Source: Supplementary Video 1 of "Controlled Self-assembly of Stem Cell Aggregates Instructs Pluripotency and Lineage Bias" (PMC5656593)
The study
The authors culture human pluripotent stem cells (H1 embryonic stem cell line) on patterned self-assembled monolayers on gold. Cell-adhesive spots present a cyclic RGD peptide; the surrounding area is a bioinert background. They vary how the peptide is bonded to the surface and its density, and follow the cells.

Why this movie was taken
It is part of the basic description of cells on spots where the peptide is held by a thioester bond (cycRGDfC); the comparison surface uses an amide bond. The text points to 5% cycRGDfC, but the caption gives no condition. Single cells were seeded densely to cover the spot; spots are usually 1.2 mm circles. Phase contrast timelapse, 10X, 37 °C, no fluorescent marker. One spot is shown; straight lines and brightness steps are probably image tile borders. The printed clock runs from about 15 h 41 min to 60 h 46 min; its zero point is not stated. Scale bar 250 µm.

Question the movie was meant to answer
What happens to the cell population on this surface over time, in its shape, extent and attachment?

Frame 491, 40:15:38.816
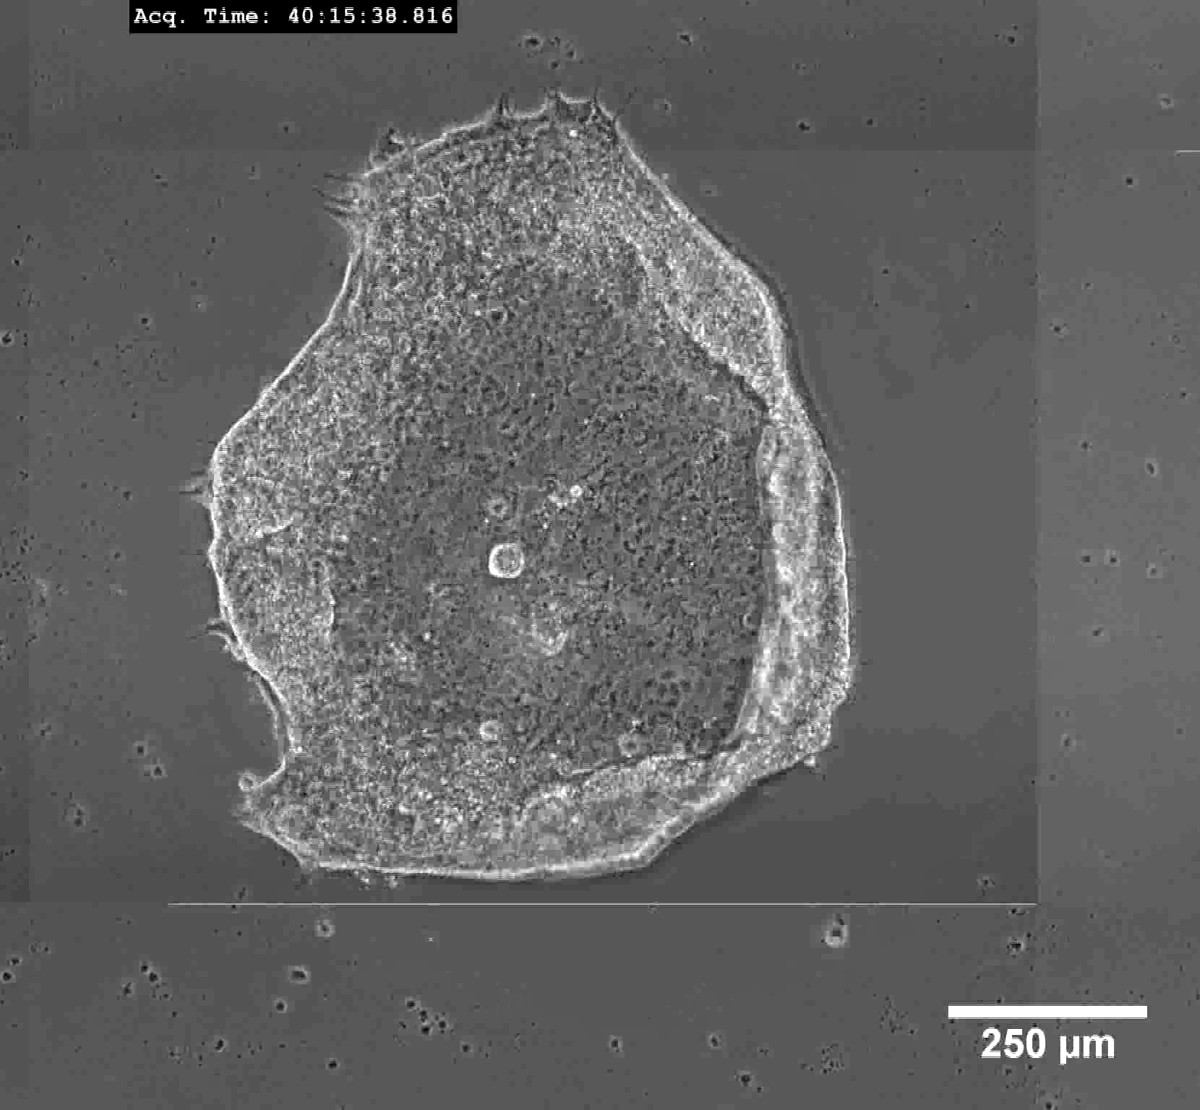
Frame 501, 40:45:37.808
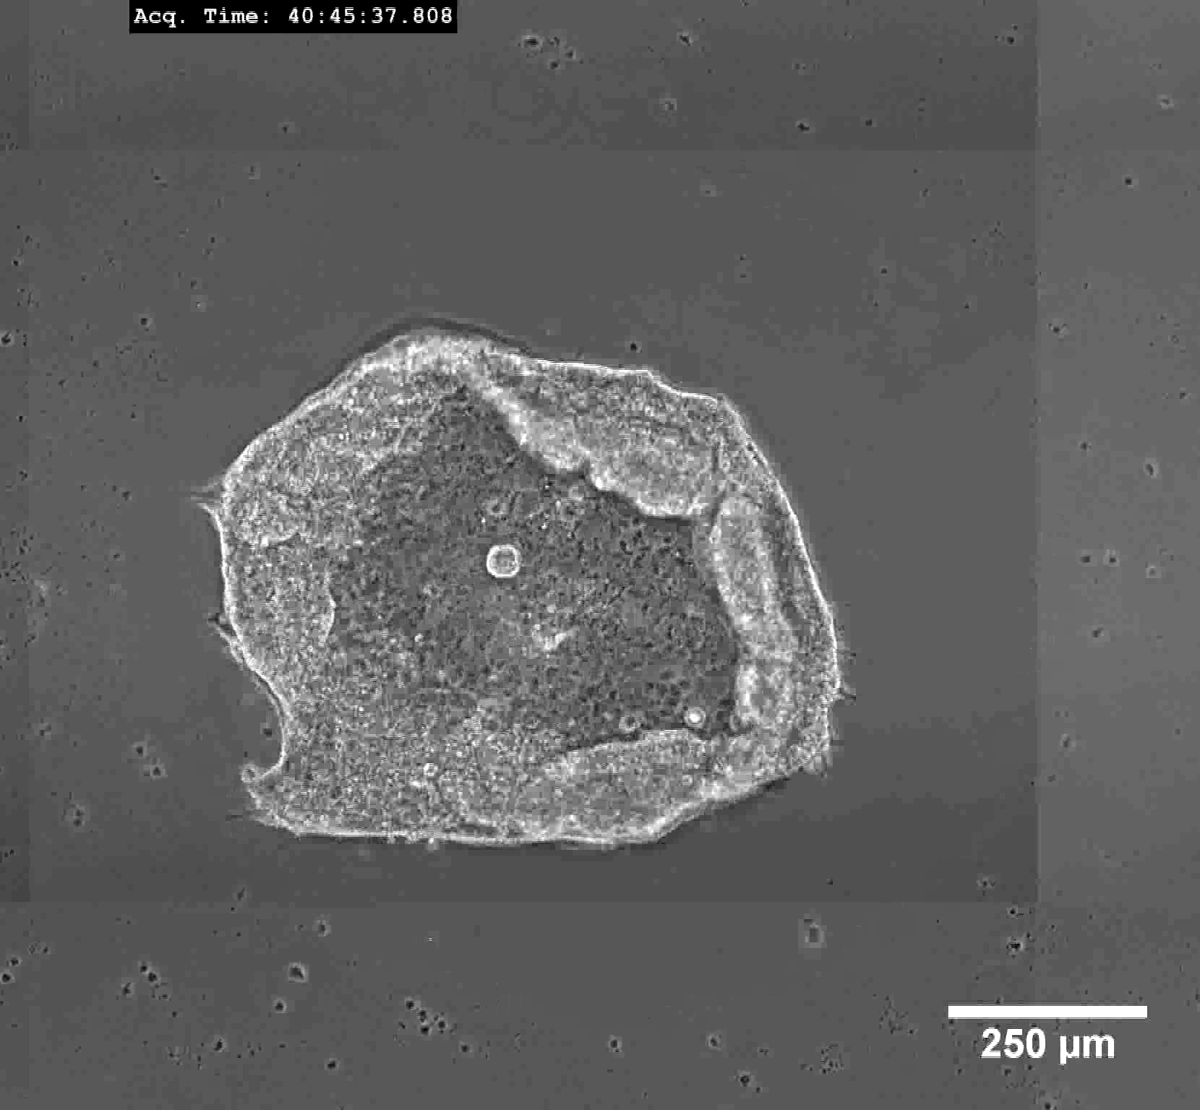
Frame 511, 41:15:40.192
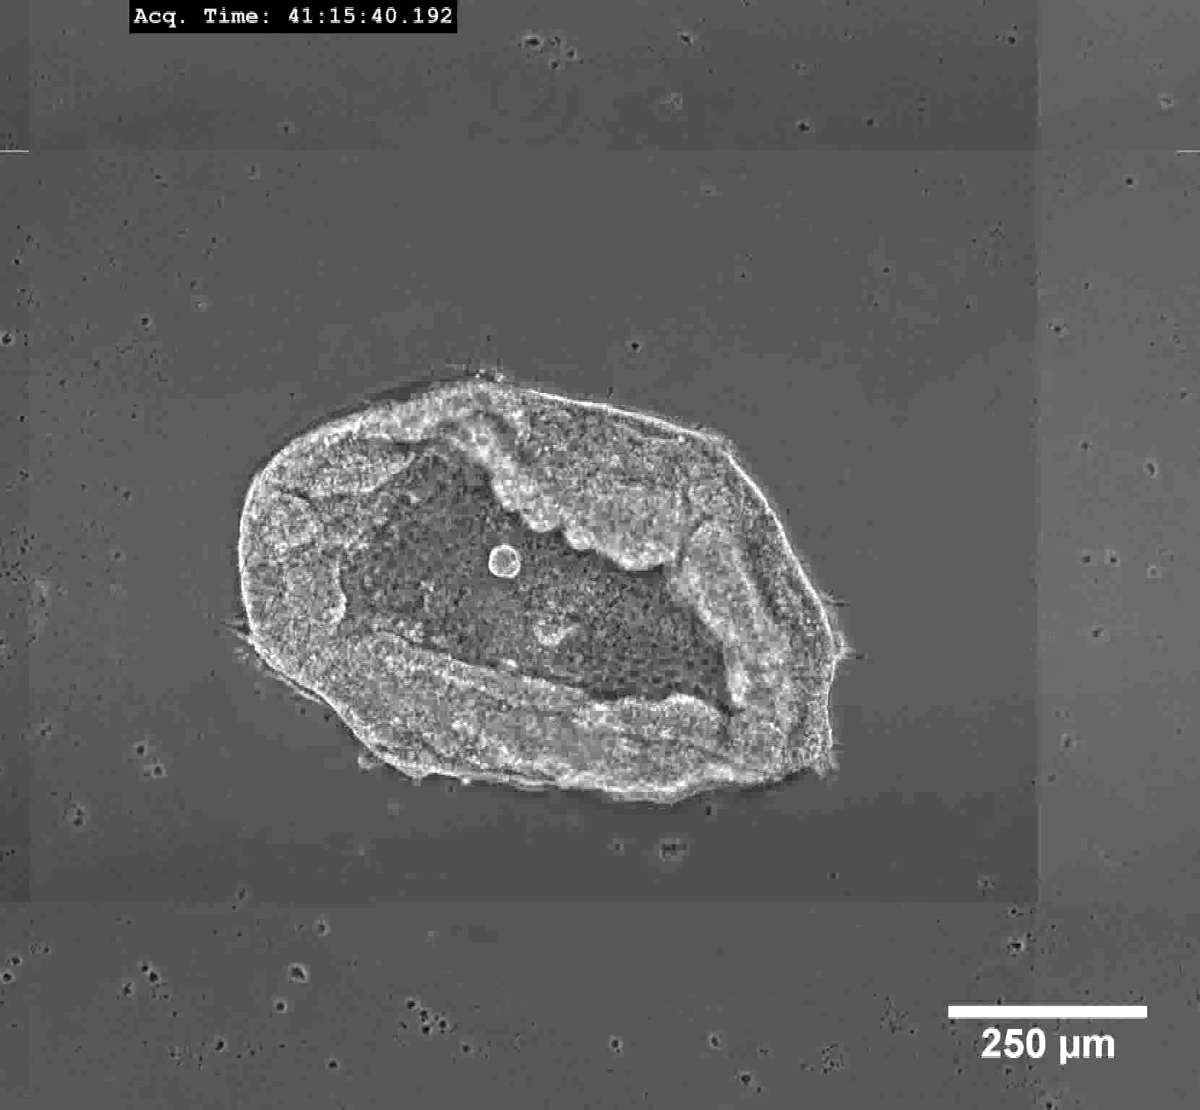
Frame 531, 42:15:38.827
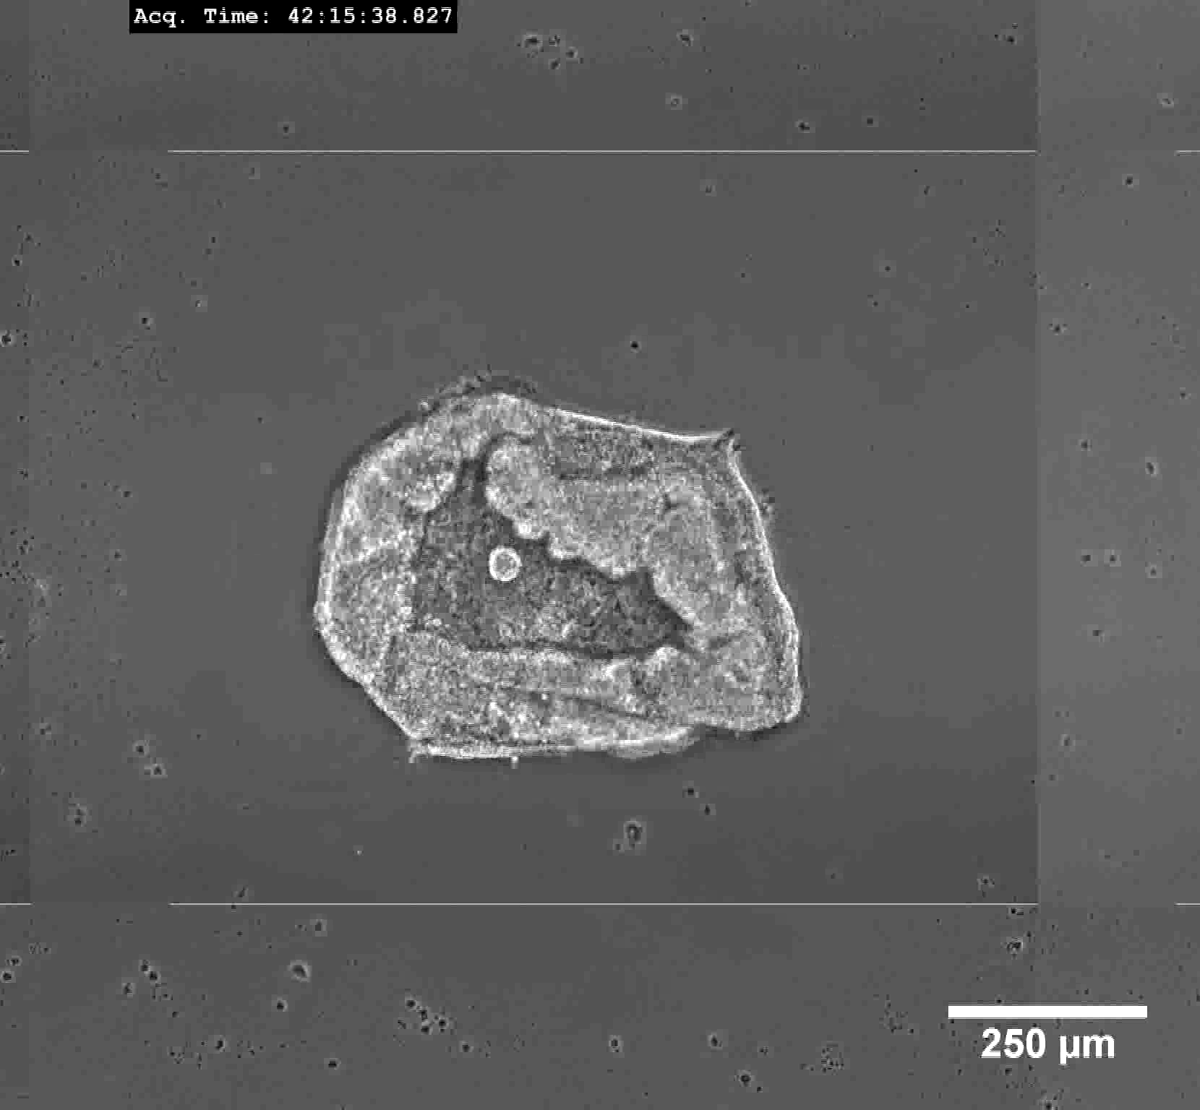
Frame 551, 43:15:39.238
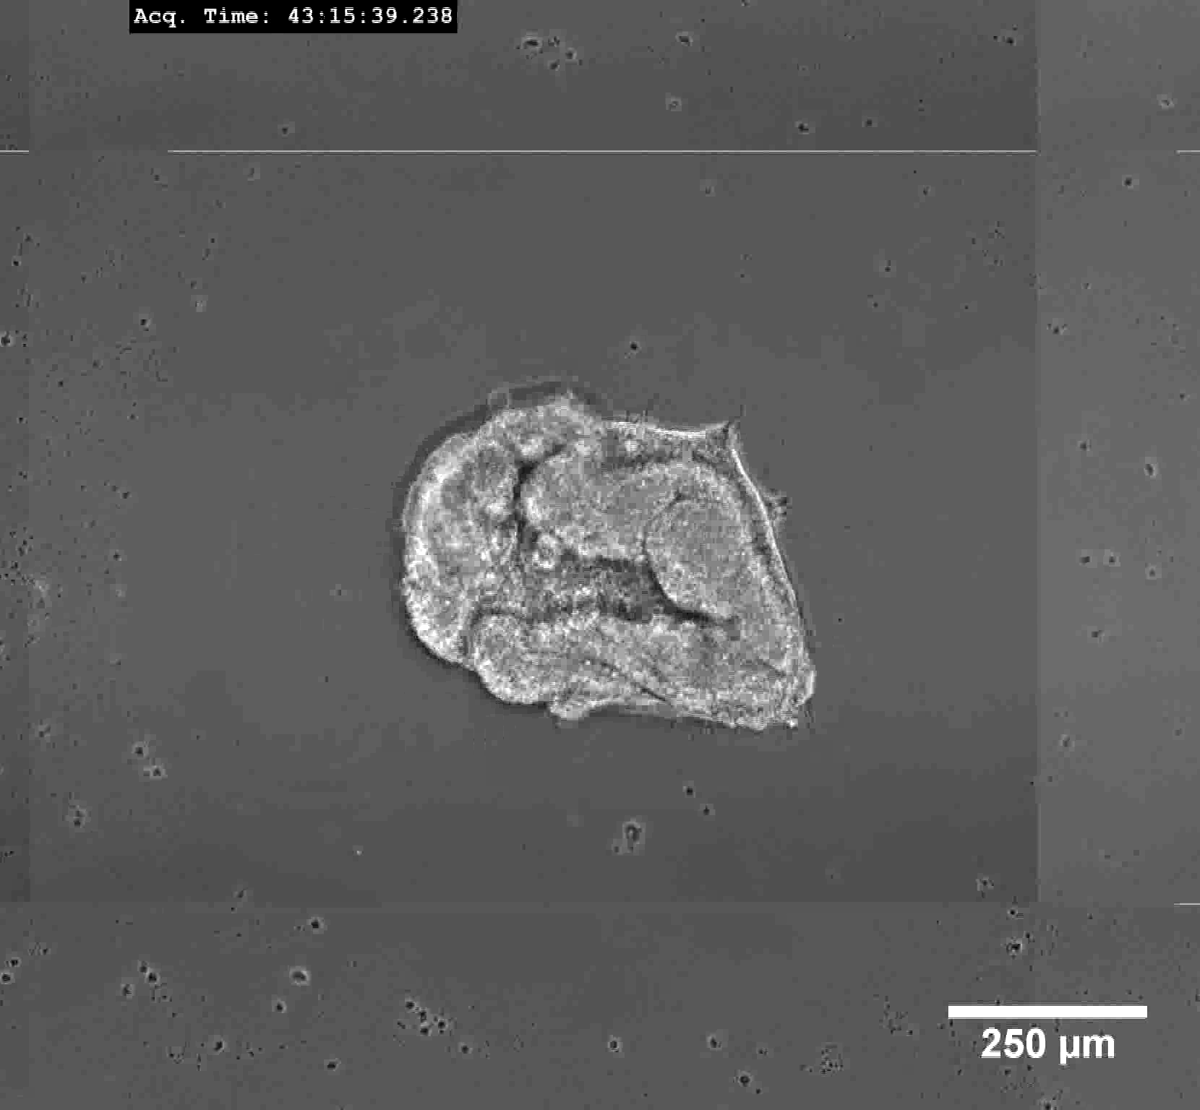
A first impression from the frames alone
The epithelium rolls over its own attached centre like a closing purse. Seen: a sharp inner lip advances over cells that barely move (less than 5 µm just ahead of the right lip at 40:15-40:45), small rounded cells vanish at the lip, and the open centre narrows to a slot by 43:15. Inference: the rim folds over instead of crumpling in the plane. If the apical side faces the medium, as usual in hESC monolayers, this would bury apical surface and leave basal surface outside, an unusual route from flat monolayer to 3D aggregate.

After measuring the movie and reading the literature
Freed stem-cell sheet closes inward from its rim
When one disc of human stem cells lost its grip at the rim, the rim became a thick lip that moved inward while most of the centre stayed still until reached; folding is the likeliest reading, but overlapping layers and which cell face ends up inside were not seen.

No section or label exists for the collapse, so overlap of layers cannot be shown here, and the one test for an intact sheet behind the lip came back empty. What follows is one spot in one movie.

On this surface the peptide holding the cells is slowly lost and the disc lets go at its rim. Images come every 30 minutes, each repeated ten times; the background is steady to about 1 px. By 40:15 the right side has come in by over 200 µm and is a thick band with a sharp inner lip. The other sides follow, and by 43:15 only a slot is open. The lip advances in 6 of 6 measured steps on two sides: upper 211, 76 and 20 µm, right 39, 22 and 16 µm. Cells 38-63 µm ahead move under 5 µm in 4 of 6 steps, but closer in only 2 of 6 do. With larger patches the centre moves 1.3-4.6 µm per step to 41:45. Two of three landmarks are overtaken by the lip; the third is pushed aside. The observation is real, with the 'under 5 µm' figure true only beyond about 40 µm.

The interpretation needs correcting. The centre is not a fixed floor: of 1,368 interior patches in place at 40:15, 216 lie over bare substrate half an hour later and 413 by 41:45. Attached tissue is therefore peeled and carried in. I favour a carpet freed at its edge, bending up and inward with the peel front following (overlap about 0.65), because of the scalloped lip, its shadow and the lobes that meet as clefts. Thickening in place (about 0.3) remains open: a ridge forms hours earlier, shortening from about 260 to 85 px fits both, and attached cells would stay still in both. Which face ends up inside, and what drives the motion, are untested.

The source paper already says the monolayers detach at the edges and 'involuted'. Fig. 1C shows this ring, Fig. S7A shows it in a second spot, and one amide-bonded spot stays flat. It plots total area only and calls the origin of the pores unknown. The nearest other paper, on MDCK sheets between collagen gels, proves folding from the periphery with x-z sections (PMC4149355). What is left as new is modest: separate motion of lip and centre, and later loss of in-place interior. One confocal stack with an apical marker would settle the rest.

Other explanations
1. In-plane pile-up: freed tissue contracts and thickens with no overlap. About 0.3. For: dense bands and a ridge form at the upper right hours before collapse; the 260-to-85 px shortening fits thickening too; attached cells ahead would also stay still; no sheet was recovered behind the lip. Against: sharp scalloped lip with a shadow, lobes that meet as clefts.
2. Rim closing over a centre that stays attached throughout (the literal title). About 0.1 as the whole story. Against: 16-30% of in-place interior patches end over bare substrate. The centre is largely still to 41:45, and the large round cell to 42:15.
3. Rim cells crawling over the colony, as in gel-overlaid MDCK sheets. About 0.05. Against: up to 211 µm in 30 min together with retraction of the outline; inference only.
4. Artefact (drift, tile lines, repeated frames). Below 0.02.
Rival 2 overlaps with the best explanation, so these are not exclusive shares.

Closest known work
PMC5656593 (opened): same movie; reports edge detachment and involution and shows the ring. Left as new: lip and centre measured separately, and that in-place interior is later carried off.
PMC4149355 (opened, passages), nearest other paper: MDCK sheets overlaid with collagen fold from the periphery, the edge moves to the centre and a lumen forms, shown in x-z sections; needs integrin-β1, Rac1 and polarity, not slowed by ROCK inhibition. Same: inward closing of the rim. Differs: gel on both faces, migration rather than release, no folding if one substrate was glass, canine kidney cells. Left as new: a similar closing in human stem cells without overlay gel, folding unproven.
PMC12412540 (opened, passages): cold-released iPSC micropatterns become spheroids; no edge folding in passages read.
PMC10369253 (opened, passages): lifted hPSC micropatterns; no rim folding in passages read.
PMC6398478 (abstract only): MDCK monolayers detach from curved walls by contractile stress.

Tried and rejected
Went against or failed: in-place matching behind the lip found no recoverable sheet; right-lip neighbours moved 8.9-22.8 µm in several bins; the third landmark was pushed, not buried; 16-30% of in-place interior went bare; a dense ridge preceded collapse. Strict small-window matching failed in the centre and was replaced by band-passed larger windows. My earlier statement that the centre starts to travel by 42:15 is withdrawn: lips had entered the box, and the large round cell is still in place then. Hinge landmarks are lost between 481 and 491. Lower and left lips were not measured. Nine literature searches (21-24, 31-34, 37) found nothing closer than the papers listed; only open-access titles and abstracts were searched.

